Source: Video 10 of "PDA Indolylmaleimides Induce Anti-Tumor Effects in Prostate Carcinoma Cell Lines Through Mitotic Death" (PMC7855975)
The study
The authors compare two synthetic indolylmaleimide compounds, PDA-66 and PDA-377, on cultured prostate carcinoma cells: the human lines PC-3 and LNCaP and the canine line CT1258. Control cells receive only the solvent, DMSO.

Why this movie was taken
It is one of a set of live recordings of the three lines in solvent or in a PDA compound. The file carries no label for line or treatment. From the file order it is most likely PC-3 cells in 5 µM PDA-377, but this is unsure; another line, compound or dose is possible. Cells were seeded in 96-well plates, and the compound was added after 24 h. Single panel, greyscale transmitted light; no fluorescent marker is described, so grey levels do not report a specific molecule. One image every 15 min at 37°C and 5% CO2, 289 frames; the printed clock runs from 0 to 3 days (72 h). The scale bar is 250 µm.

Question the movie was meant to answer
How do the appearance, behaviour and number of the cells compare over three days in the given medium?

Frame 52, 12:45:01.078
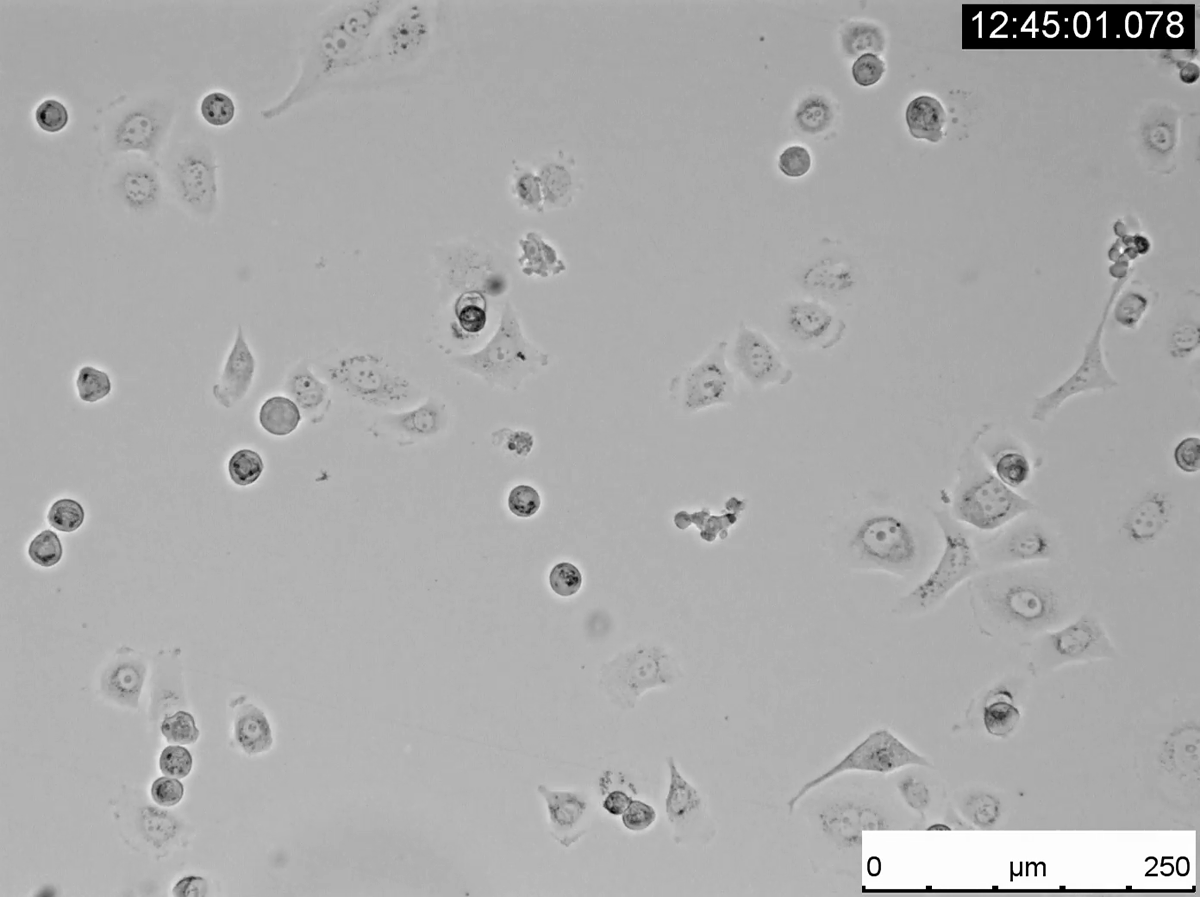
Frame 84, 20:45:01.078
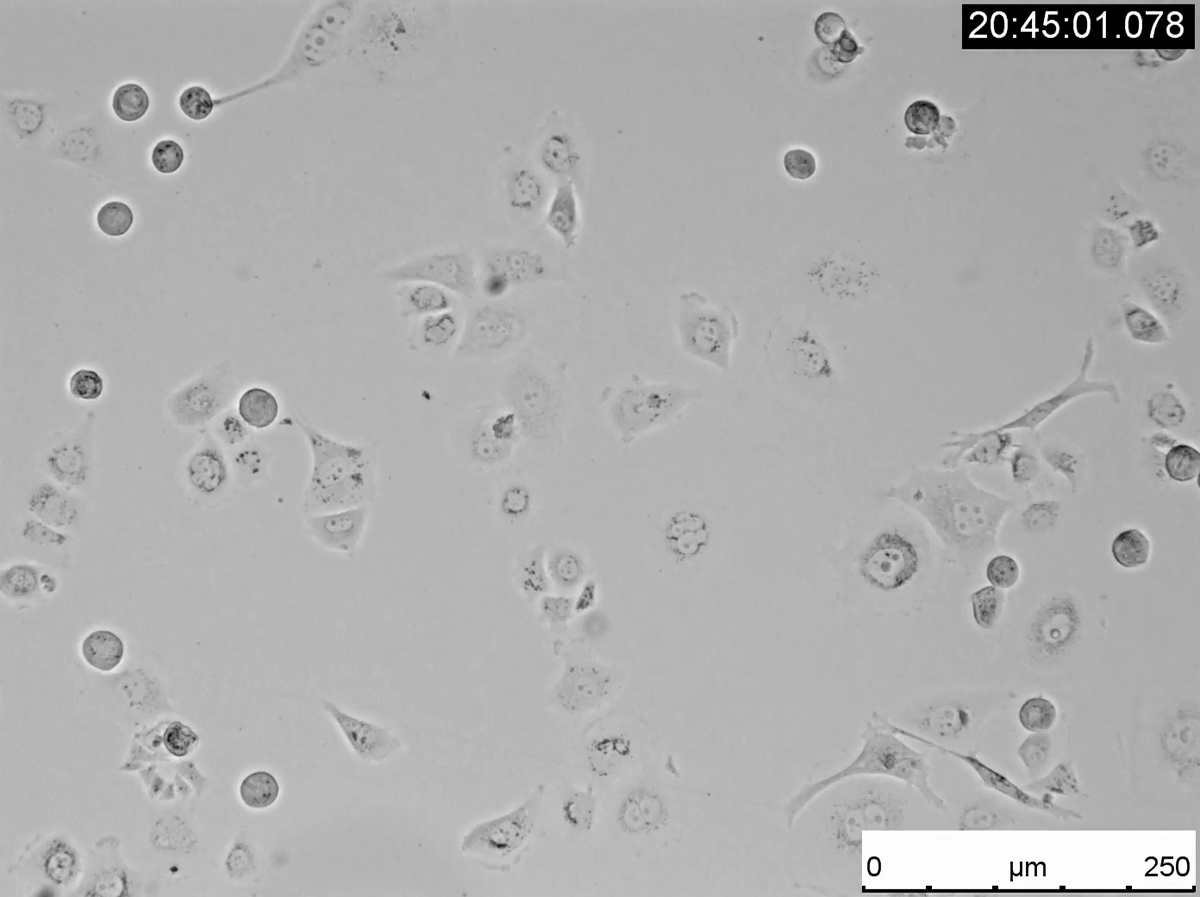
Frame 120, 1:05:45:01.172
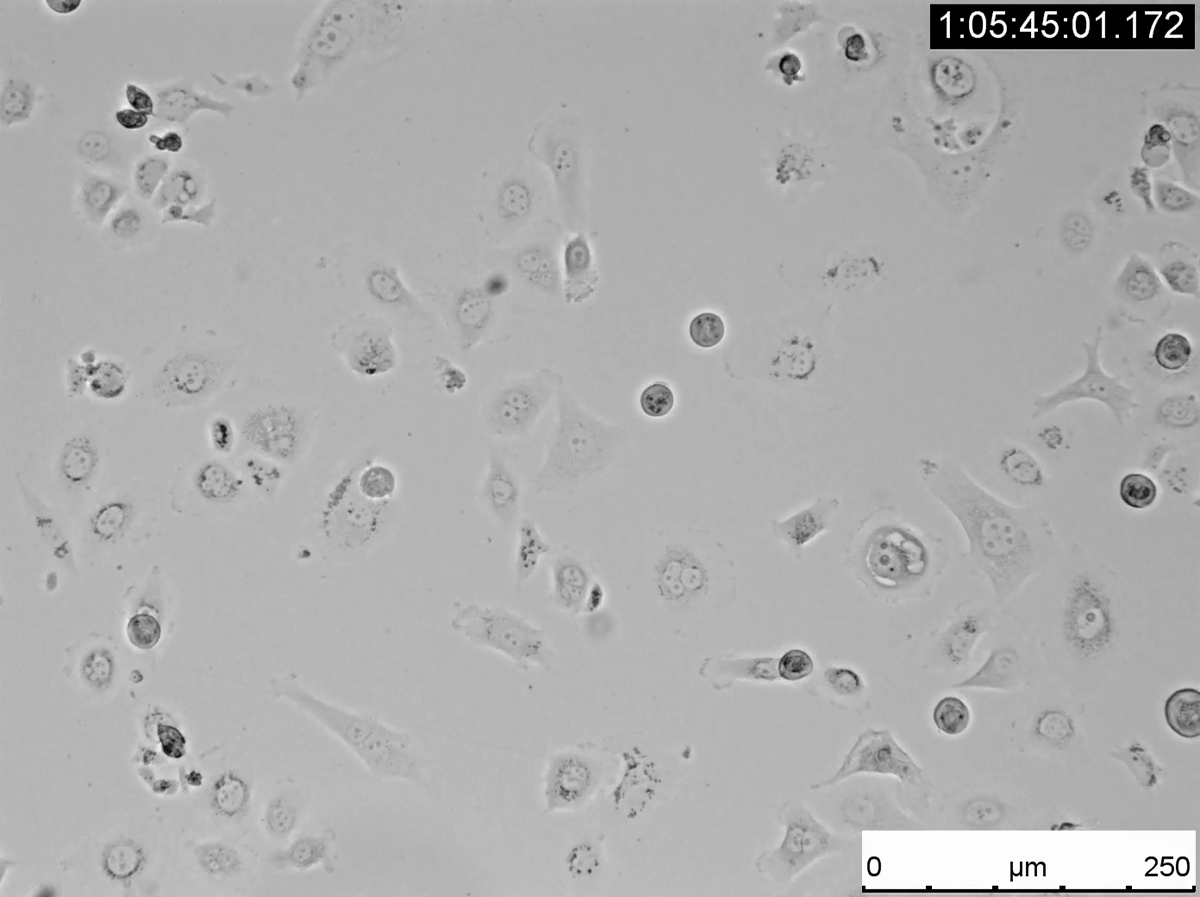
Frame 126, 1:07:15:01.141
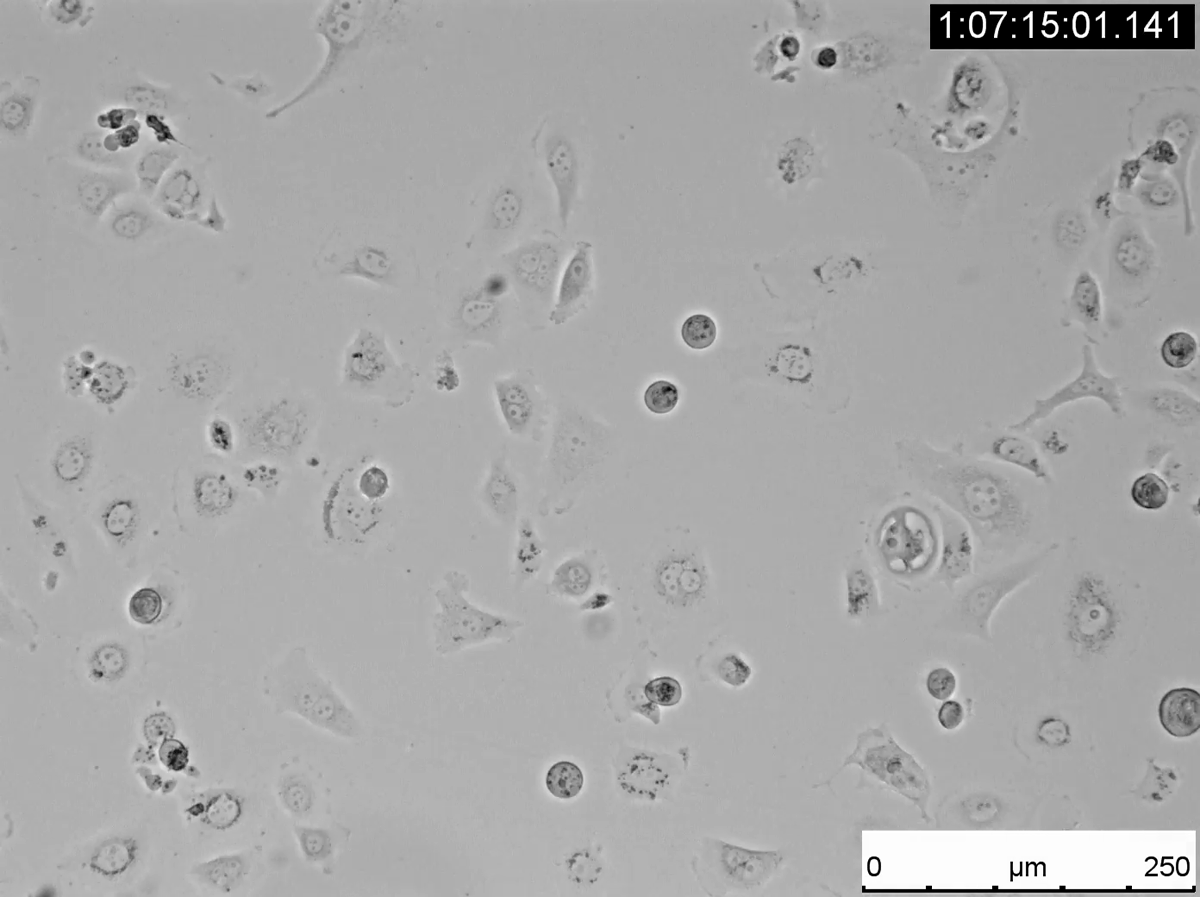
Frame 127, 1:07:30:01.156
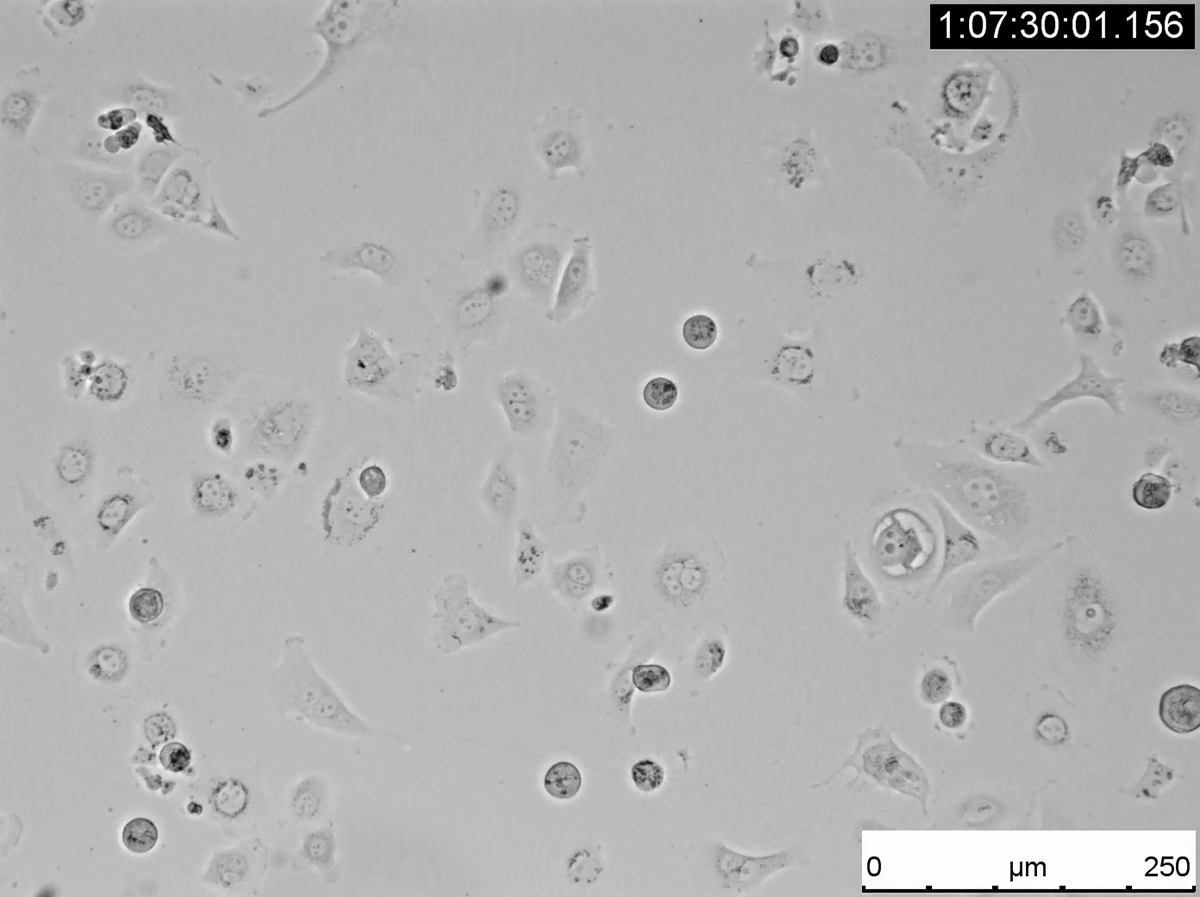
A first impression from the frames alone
A cell survives about 16 h of rounding, lives flat for about 14 h, then collapses: a second traced case of delayed death. The notes left the history of the cell that collapsed at 1:15:00 untraced. Following the close-ups back, it appears to be the large cell that rounded by 7:15, beaded by 23:15 and was flat by 1:01:15. It keeps its place as a large, mottled flat cell, elongates by 1:13:00, and a dark spiky ball lies at the same spot at 1:15:00. The ball later looks smoother (1:18:00-1:19:00) and only debris remains by 2:01:15. With the re-fused cell that died at 1:19:00, this makes two traced cells that died about 14 and 28 h after leaving the rounded state. Post-slippage death is known for antimitotic drugs. The long and variable survival is the interesting part, since an endpoint count would score these cells as recovered.

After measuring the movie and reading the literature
Cell escapes blocked division, then dies hours later
One prostate cancer cell stayed round for about 16 hours in what looks like a failed division, flattened into a cell with two nucleus-like areas for about 14 hours, then shrank to a dark dead-looking ball within one 15-minute step; this delayed death is already known for drugs that block division.

What could not be tested comes first: no rate of collapse was measured in arrested versus never-arrested cells, so whether the earlier arrest or the compound caused this death is open. The control-looking movie also contains abrupt collapses.

The sequence itself is confirmed for the one target cell. A flat, single-nucleus cell contracts at frames 26-29 and is a smooth sphere by 30-31. It stays round until frame 93, about 16 h. At 94 it breaks into a smooth lobe and a mass of blebs, the pieces re-merge, and by 100-103 one flat cell lies there. Two pale, nucleus-like areas become clear in it. It elongates but stays in place through frame 156; one frame later, at 1:15:00, a dark rough ball occupies the site. Contrast at the 5th percentile goes from -23 to -128 while the whole-frame difference stays near its median, so this is not a splice.

The ball sheds granules, smooths, swells and shrinks, and does not re-spread. It was not debris by 2:01:15: neighbours had carried it away, and it is still a discrete body at frames 198-203.

One similar sequence was found in each of two other treated-looking movies. In Video_2 a cell is round for roughly 8-10 h, and one of two visible products collapses about 9 h after exit; the other is still flat then. In Video_11, sampled sparsely, two flat products collapse about 7-10 h after exit. A further uncertain case in the main movie collapses about 4 h after exit.

In the control-looking movie, 2 clear and 2 probable collapses were seen among 12 viewed hits, one in a multinucleate-looking cell. Only that one was traced back, so absence of a long arrest in the control is not established. Mitosis, binucleation and apoptosis are inferred from shape.

The source paper shows most of this. Figure 2 traces rounding, unequal division, re-merging and survival, and the Discussion names post-slippage death as a possible fate. It traces no such death. A related study shows the same re-merging and survival in PC-3 with another compound. Elsewhere, post-mitotic death is timed cell by cell, averaging 7.81 h after exit in one condition, and 10% of slipped DLD-1 cells die in the next interphase.

I conclude that this is a real, well-followed example of a known fate. Its modest value is a caution that some surviving multinucleate cells may only be delayed. The movie's label is unsure; if it is 5 uM PDA-377, it conflicts with the reported lack of visible effect.

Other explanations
1. Tracking swap (flat cell crawled off, another made the ball): about 2%. Frames 152-157 were viewed one by one; nothing arrives and the flat cell vanishes from the ball's site. 
2. A second mitotic rounding: about 5%. Mitotic-type roundings in the same movie (frames 68, 74, 78, 222, 268) give smooth bodies, and a neighbour rounding about 147-148 divides about 162, whereas this ball is rough, darker and sheds granules. A very brief failed mitotic entry is not excluded. 
3. Interphase death unrelated to the earlier arrest: about 40%. Similar collapses occur in control-looking Video_1 (clear at frames 288 and 348, probable at 210 and 359). 
4. Splice, focus or display artefact: below 1%. 
5. Detachment without death: about 3%; it never re-spreads. 
Rivals 1, 2, 4 and 5 are alternatives to death; rival 3 concerns cause only. Aborted cytokinesis versus true slippage cannot be told apart; lobes at 94-97 and two pale areas lean towards aborted cytokinesis with re-fusion.

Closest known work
Nearest: PMC7855975 (source, opened): rounding, failed division and re-merging in Figure 2, post-slippage death named as a possible fate; differs in that the traced cell survives. 
PMC6888667 (opened, passages): lines including PC-3, another anti-mitotic compound (FX-9), 15-min imaging; a PC-3 cell rounds, re-attaches, almost divides, re-merges and survives as tetraploid; no later death traced. 
PMC7893169 (opened, passages): 72-h single-cell imaging of NCI-H460 scoring death in mitosis, post-mitotic death and survival; average 7.81 h between exit and death with Navitoclax, 40% post-mitotic death in 10 nM paclitaxel. Same fate class and hours-long delay; other cells and drugs. 
PMC4868679 (opened, passages): DLD-1 with an Eg5 inhibitor, 80% slip, 10% of these die in the next interphase, 62% after Mcl-1 RNAi. Same fate; other line and drug. 
PMC5711930, PMC6274067, PMC3006339, PMC4506520: search listings only, not opened. 
Left as new: only a traced example, with its timing, in this compound series.

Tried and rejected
Tracking swap: rejected by single frames 152-159. Splice or brightness jump at 157: rejected. Second mitosis: unlikely. Automatic search for sudden dark bodies: recovers the test event at 157 but mixes mitotic rounding, death and carried debris. Hits were 14 main, 30 Video_11, 12 Video_2 and 40 control-looking Video_1, so the control had the most; that goes against a simple drug effect, though it is also more crowded, was imaged every 12 min and contains normal divisions, and hits are not death rates. Only larger hits were viewed. A first measurement script returned no output and was rewritten. Backtracking in Video_1 and Video_11 used sparse frames. LNCaP and canine movies were not opened. The companion cell (1:19:00) was not tested.

